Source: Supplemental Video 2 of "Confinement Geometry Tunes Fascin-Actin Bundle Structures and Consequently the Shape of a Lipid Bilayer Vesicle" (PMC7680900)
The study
The authors use a cell-free system. They enclose purified actin and actin crosslinkers (fascin, with or without α-actinin) in giant unilamellar lipid vesicles (GUVs), made by droplet encapsulation, and study the actin structures that form and the shape of the vesicles.

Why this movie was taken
It is part of the experiments in which vesicles containing crosslinked actin are exposed to 488 nm light. This vesicle contains actin and fascin at a fascin/actin molar ratio of 0.1, without α-actinin; samples were imaged at least 1 hour after polymerization and bundling began. Single panel, greyscale, actin channel only: about 10% of the actin carries ATTO 488, so brightness reports actin. The lipid membrane is not shown. The 488 nm light both excites the dye and is the treatment. Spinning disk confocal, 60× objective, 500 ms exposure, 2 frames/s; the printed clock runs from 0 to 92 s. Scale bar 10 µm.

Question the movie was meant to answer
What, if anything, happens to the actin and to the outline of the vesicle during exposure to 488 nm light, and when?

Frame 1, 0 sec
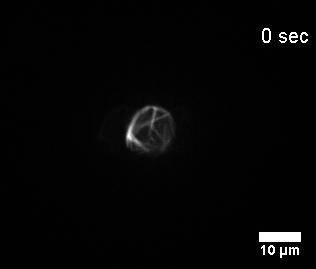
Actin filaments, packed side by side by fascin into stiff, parallel bundles, fill a closed lipid vesicle with no motors and no cell machinery. In other vesicles, fascin bundles not anchored to the membrane tend to be straight and to kink where it blocks them (PMC8050101), and they can be rigid enough to hold a vesicle out of round (PMC8478941). The membrane resists through its tension and bending stiffness, so the outline reflects a balance between the two. Polymerization and bundling were set up at least an hour earlier, so this network is probably near steady state. The experiment asks whether 488 nm light, absorbed by the ATTO 488 on about a tenth of the actin, upsets that balance, for instance through photochemical damage to filaments, crosslinks or lipid.

At the start, the bundles form a cage roughly 12-13 µm long and 10.5-11.5 µm wide. Many curve along the periphery, while several straighter ones cross the interior or lie on the near or far membrane, meeting at junctions. Actin is densest on one flank, where bundles converge at a blunt corner and finer ones fan out beyond it. The long axis runs from this corner to the shoulder opposite, where an oblique bundle meets the rim, so bundles probably push the unlabelled membrane outward at both ends. The vesicle, its outline inferred from actin alone, is about 15% longer than wide.

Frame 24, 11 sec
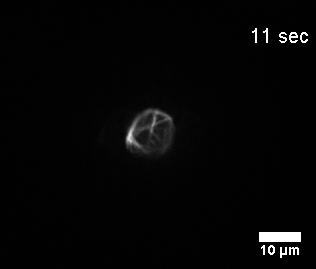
The fascin-bundled cage holds together through the first 11 s of illumination, with no clear sign that light has broken bundles, released crosslinks or let the membrane collapse. The same bundles still meet at the same central junction, the dense corner persists, and the vesicle stays about 15% longer than wide. Fascin crosslinks therefore seem to be carrying the load as before, at least at this resolution.

The vesicle shifts by less than a micron and its bundles tilt slightly, most clearly at 2-3 s, probably through thermal motion or drift. Opposite the dense corner, the rim looks more angular where an oblique bundle reaches it, but this shoulder sharpens and softens within seconds, so it probably reflects cage rotation or membrane fluctuation, not a lasting shape change. Some finer bundles are fainter; the total actin signal has not measurably fallen, so movement out of focus explains this better than bleaching or filament loss. If light damage is accumulating, it has not yet visibly upset the balance between bundles and membrane.

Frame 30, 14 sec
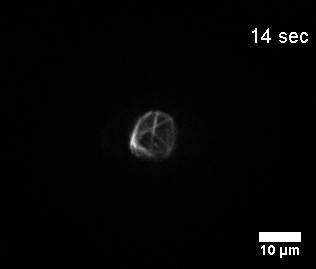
The bundled cage still bears load, but it may be starting to settle into a slightly different shape. The dense corner moves about 1 µm toward the vesicle centre while the opposite rim moves less than half that, so the cage is marginally narrower across this axis and slightly longer across the other. The shift builds gradually over the 3 s, without a sudden snap. A small rotation or tilt of the cage could produce the same projection, and the far end of the vesicle coming better into focus fits that, so this is not yet evidence of softening or contraction.

The crossing bundles keep their junction and stay straight, which argues against widespread loss of fascin crosslinks. Beside the top end of the long crossing bundle, the rim actin shows a faint gap in the last second or so. It could be a local separation of bundles, but tilt out of focus is as likely. The actin signal does not dim measurably over these seconds, so bleaching is not what makes the gap.

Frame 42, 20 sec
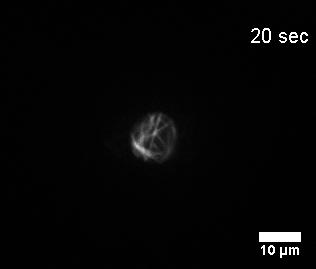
The cage now starts to fail locally: the bundle that arched along the membrane from the dense corner to the top loses its continuity. It is still a smooth arc at 15-16 s. By about 17 s it is interrupted near the top and bows inward, and over the next 3 s it gives way to several short, misaligned strands inside the flank. The faint gap noted at 14 s was therefore probably the start of this separation rather than just tilt. The total actin signal stays level meanwhile, so actin is being rearranged rather than bleached from view.

The crossing bundles opposite keep their arrangement and their junction becomes more distinct, so whole-cage rotation cannot easily explain the change, though some strands may be sliding over the near membrane. A bent bundle stores elastic energy, so severed filaments or lost fascin links would let it spring away and fray. Light-generated reactive oxygen is a plausible cause, but untested here.

The dense corner spreads into a band along the lower flank, and the outline becomes slightly rounder, as if less pushed out. Its mean diameter stays near 12 µm, without collapse.

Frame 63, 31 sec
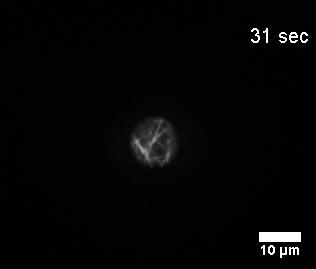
The bundle network keeps losing continuity, and the failure now reaches beyond the flank that broke first. The loose strands there draw up alongside the long crossing bundle by about 22 s, then fade between 24 and 31 s into a grainy haze with few resolvable bundles. Small isolated bright spots also appear briefly, outside the dense band and at the opposite rim at 21-24 s and inside the cage at 27-30 s, probably pieces released from bundles. The haze would fit bundles coming apart into short or unbundled filaments, though some may have moved out of focus; the total actin signal falls by only a few per cent, so bleaching cannot have erased the pattern.

The dense band straightens early, by about 22-26 s, into a short chord, as a bent bundle would if it were freed at one end and released its elastic energy. On the opposite rim, the smooth arc gives way by 31 s to short, straight segments, suggesting breaks there too. The main crossing bundles persist as a Y, but the lower arms of their junction weaken, so damage looks patchy.

The vesicle's long axis shortens while its mean diameter stays near 12 µm. It becomes rounder, consistent with less outward push from the bundles, and has not collapsed.

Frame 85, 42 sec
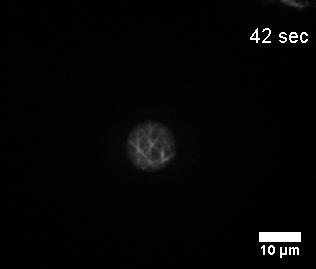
The bundles keep losing order, and those that remain now move more freely inside a relaxed vesicle. The chord on the lower flank opens into a fan of strands at 33-36 s, is a single line again by 38 s, and by 42 s runs from the rim toward the vesicle's lower pole. Such reversible rearrangement suggests loosened bundles pivoting or sliding past each other, or the cage rotating, rather than a simple sequence of breaks. Short segments opposite appear between 40 and 42 s, too fast for new assembly to be likely, so they probably swung into focus.

The crossing bundles still meet near the centre, but they are fainter against a more even actin haze. The total actin signal falls by only about 8%, while the contrast of bundles against the haze drops by about a third. Bleaching is therefore a minor part; filaments leaving bundles fit better, though defocus could contribute. The vesicle stays 11-12 µm across and its outline is now nearly circular, about 5% longer than wide, as expected when membrane tension dominates a weakened cage. It shows no sign of collapse.

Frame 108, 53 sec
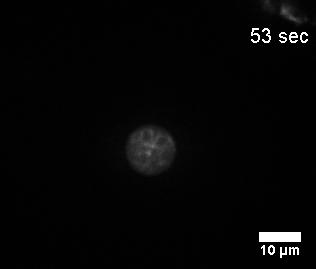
The cage passes from loosened bundles to a largely disordered actin mesh, with few long, straight bundles left in the focal plane. The bent strand along the lower flank is still clear at 44-46 s. By 46-48 s straight segments radiate from the central junction, and at 49 s short pieces lie at new angles, so bundles are probably pivoting and sliding as they come apart. From 51 s most lines blur into haze, and by 53 s the actin forms short strands and bright spots around the former junction, with rounded, actin-poor gaps between strands nearer the top.

Bleaching would not erase the pattern this way, and the total actin signal hardly changes over these 11 s. Filament severing or fascin loss would fit, although rotation or a focus change could hide some bundles, and the vesicle has drifted about 1 µm. The haze fills the interior, suggesting that much actin is retained as short or unbundled filaments. The vesicle is almost perfectly circular and still 11-12 µm across, so the loss of order has not made it collapse.

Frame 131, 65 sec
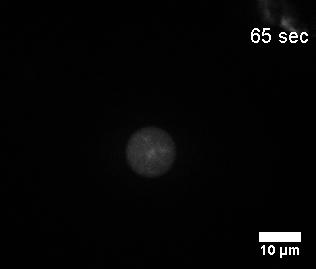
The last long bundles come apart, leaving the actin far more evenly dispersed in an intact vesicle. Strands form a Y at 55 s, and the rounded actin-poor gaps fill in by about 57 s, so filaments are probably now short or loose enough to spread into them. At 59 s a nearly straight line, brighter on one side of the junction, spans most of the vesicle, so at least one long bundle, or several aligned pieces, had probably been tilted out of focus.

That line shrinks by 61 s to a bright spot with a short arm, and by 63-65 s only grains and a faint central patch remain. Breakage or unbundling fits this best, though a remnant could again be out of focus. Bleaching explains the slight overall dimming, but not the evening-out.

The vesicle stays circular and about 12 µm across, and the haze ends sharply at its edge, so the membrane still retains actin without a supporting cage.

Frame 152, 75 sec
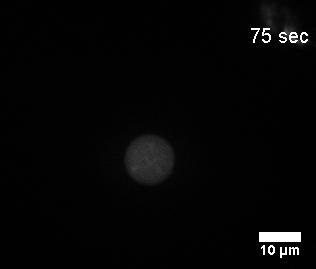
The last bundle fragments disperse or leave the focal plane, and the vesicle now holds actin with almost no resolvable order. Short strands still show near the centre at 66-68 s. A bright spot off-centre at 70 s can then be followed for about 2 s: it moves some 1.5 µm toward the rim by 71.5 s and looks elongated at 72 s, as a short rod turning in the focal plane would. Another spot shows briefly on the opposite side at 71.5 s, and a small one near the lower pole at 74 s. Such movement suggests small remnants drifting and tumbling freely, no longer tethered to a network. By 75 s the haze is nearly uniform, with one faint patch near the rim.

The actin keeps dimming slowly, by about 5%, probably from ATTO 488 bleaching, which also makes weak remnants harder to detect. The vesicle shifts about 2 µm, but neighbouring actin moves the same way, so this is shared drift, not propulsion. The outline stays circular and about 12 µm across, with no sign of rupture or gross leakage.

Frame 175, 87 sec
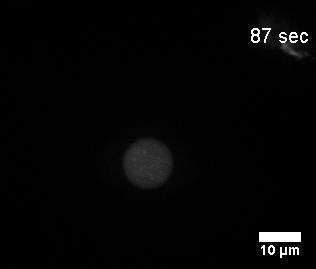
The actin has reached a dispersed end state: over these 12 s no bundle network re-forms, and the haze stays almost even from centre to rim. A few small grains come and go, clearest near the rim at 75-78 s and barely above the haze after that, probably short bundle remnants or aggregates passing through focus. Lasting evenness argues against an intact cage merely hidden by tilt, though dim remnants could escape detection. Because illumination continues, the lack of re-bundling cannot show whether the damage is reversible.

The vesicle stays circular, about 12 µm across, and its actin still ends sharply at the edge, so the membrane shows no gross leak; slow escape of small actin species could not be told from bleaching. It drifts about 1 µm.

Neighbouring actin, which drifted into view during the exposure, still holds an elongated, bundle-like streak, seen since about 44 s except where the clock hides it, and shifts further than this vesicle. How much light it had received before entering the field is unknown, so it cannot serve as a control.

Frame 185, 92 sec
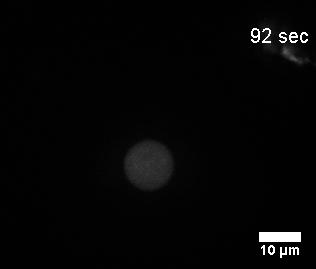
The actin stays dispersed inside an intact vesicle, with no visible change in organisation during the last 5 s. No bundle reappears, and any remaining grains are too faint to separate from the haze. The vesicle remains circular and about 12 µm across, with actin ending sharply at its edge, and drifts only about 0.5 µm. Neighbouring actin still holds its bundle-like streak.

Over the whole exposure, the cage held for about 14 s, broke first along one bent flank by about 17 s, loosened over the next half minute and lost its last clear bundles by about 65-75 s. The outline rounded gradually, from about 15% longer than wide to almost circular between roughly 12 and 45 s, as expected once stiff bundles stopped pushing on the membrane, and the vesicle never collapsed. Total actin signal fell by only about a quarter, so most of the lost pattern is reorganisation. Filament severing, depolymerization or loss of fascin links could each produce this haze. In a companion movie, bundles made with α-actinin alone survive 240 s of 3 s exposures, which points toward the fascin links as the weak step. Without an unilluminated fascin vesicle, light remains the likely but unproven cause.

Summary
Fascin packs actin filaments into stiff bundles that press on the membrane enclosing them, so the vesicle's shape reflects bundle stiffness balanced against membrane tension and bending. At 0 s the bundles form a cage about 15% longer than wide, with a dense, blunt corner on one flank and crossing bundles meeting near the centre. The cage holds for about 14 s. By about 17 s the arched bundle beside the dense corner is interrupted, and by 20 s that flank holds short, misaligned strands. From 24 to 53 s order is lost patchily: the remaining bundles pivot or slide, break up and fade into a haze that fills the interior, and by 42 s the outline is nearly circular. A long line still appears at 59 s, but only small remnants show by 63-75 s. From then to 92 s actin is almost evenly dispersed inside a circular vesicle about 12 µm across. Filament severing, depolymerization or fascin loss would fit. Bleaching is a small part: total actin signal is level for the first 20 s and falls by only about a quarter overall.

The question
During 488 nm exposure the bundle network disassembles and the elongated, slightly angular outline becomes circular, without collapse or gross leakage of actin. The intact cage (0 s), local failure (20 s), loosened bundles in a rounded vesicle (42 s), near-uniform haze (75 s) and its persistence (92 s) show the sequence. The movie answers clearly what happens to the actin and roughly when. It answers the outline part less firmly, because the membrane is unlabelled and rotation or focus could alter the projected shape. Companion movies of other fascin vesicles show the same dispersal and rounding, one with a labelled membrane that stays closed. With α-actinin alone, bundles persist through 240 s of 3 s exposures although the actin dims by more than half. That argues against light simply dissolving labelled filaments and favours the fascin links as the sensitive part, unless α-actinin holds severed filaments together. None of the movies examined follows an unilluminated fascin vesicle, so light as the cause is strongly suggested, not proven.

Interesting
The first clear failure is in a bent peripheral bundle, while straighter crossing bundles persist. Bending stress may promote breakage or fascin release where damage accumulates. Confidence is low to moderate, from one vesicle. Test by mapping break sites against bundle curvature in three dimensions, in vesicles of different sizes.

The final haze is even, with no bright rim. That argues against surviving peripheral bundles merely hidden by a focus shift, and suggests pieces small enough to disperse, either monomers or short filaments. Confidence is moderate for dispersal, low for which species. Test with FRAP or fluorescence correlation spectroscopy, plus labelled fascin and phalloidin-stabilized actin.

The vesicle rounds with little net change in size: its long axis shortens by about 1 µm and its narrow axis widens by about 0.5 µm, while the mean diameter starts and ends near 12 µm. It may be relaxing toward a sphere step by step as the cage weakens, since the rounding runs alongside the loss of bundles from about 12 to 45 s. Confidence is moderate for the rounding, low for unchanged volume or area. Test with a membrane dye and z-stacks, measuring volume and area.

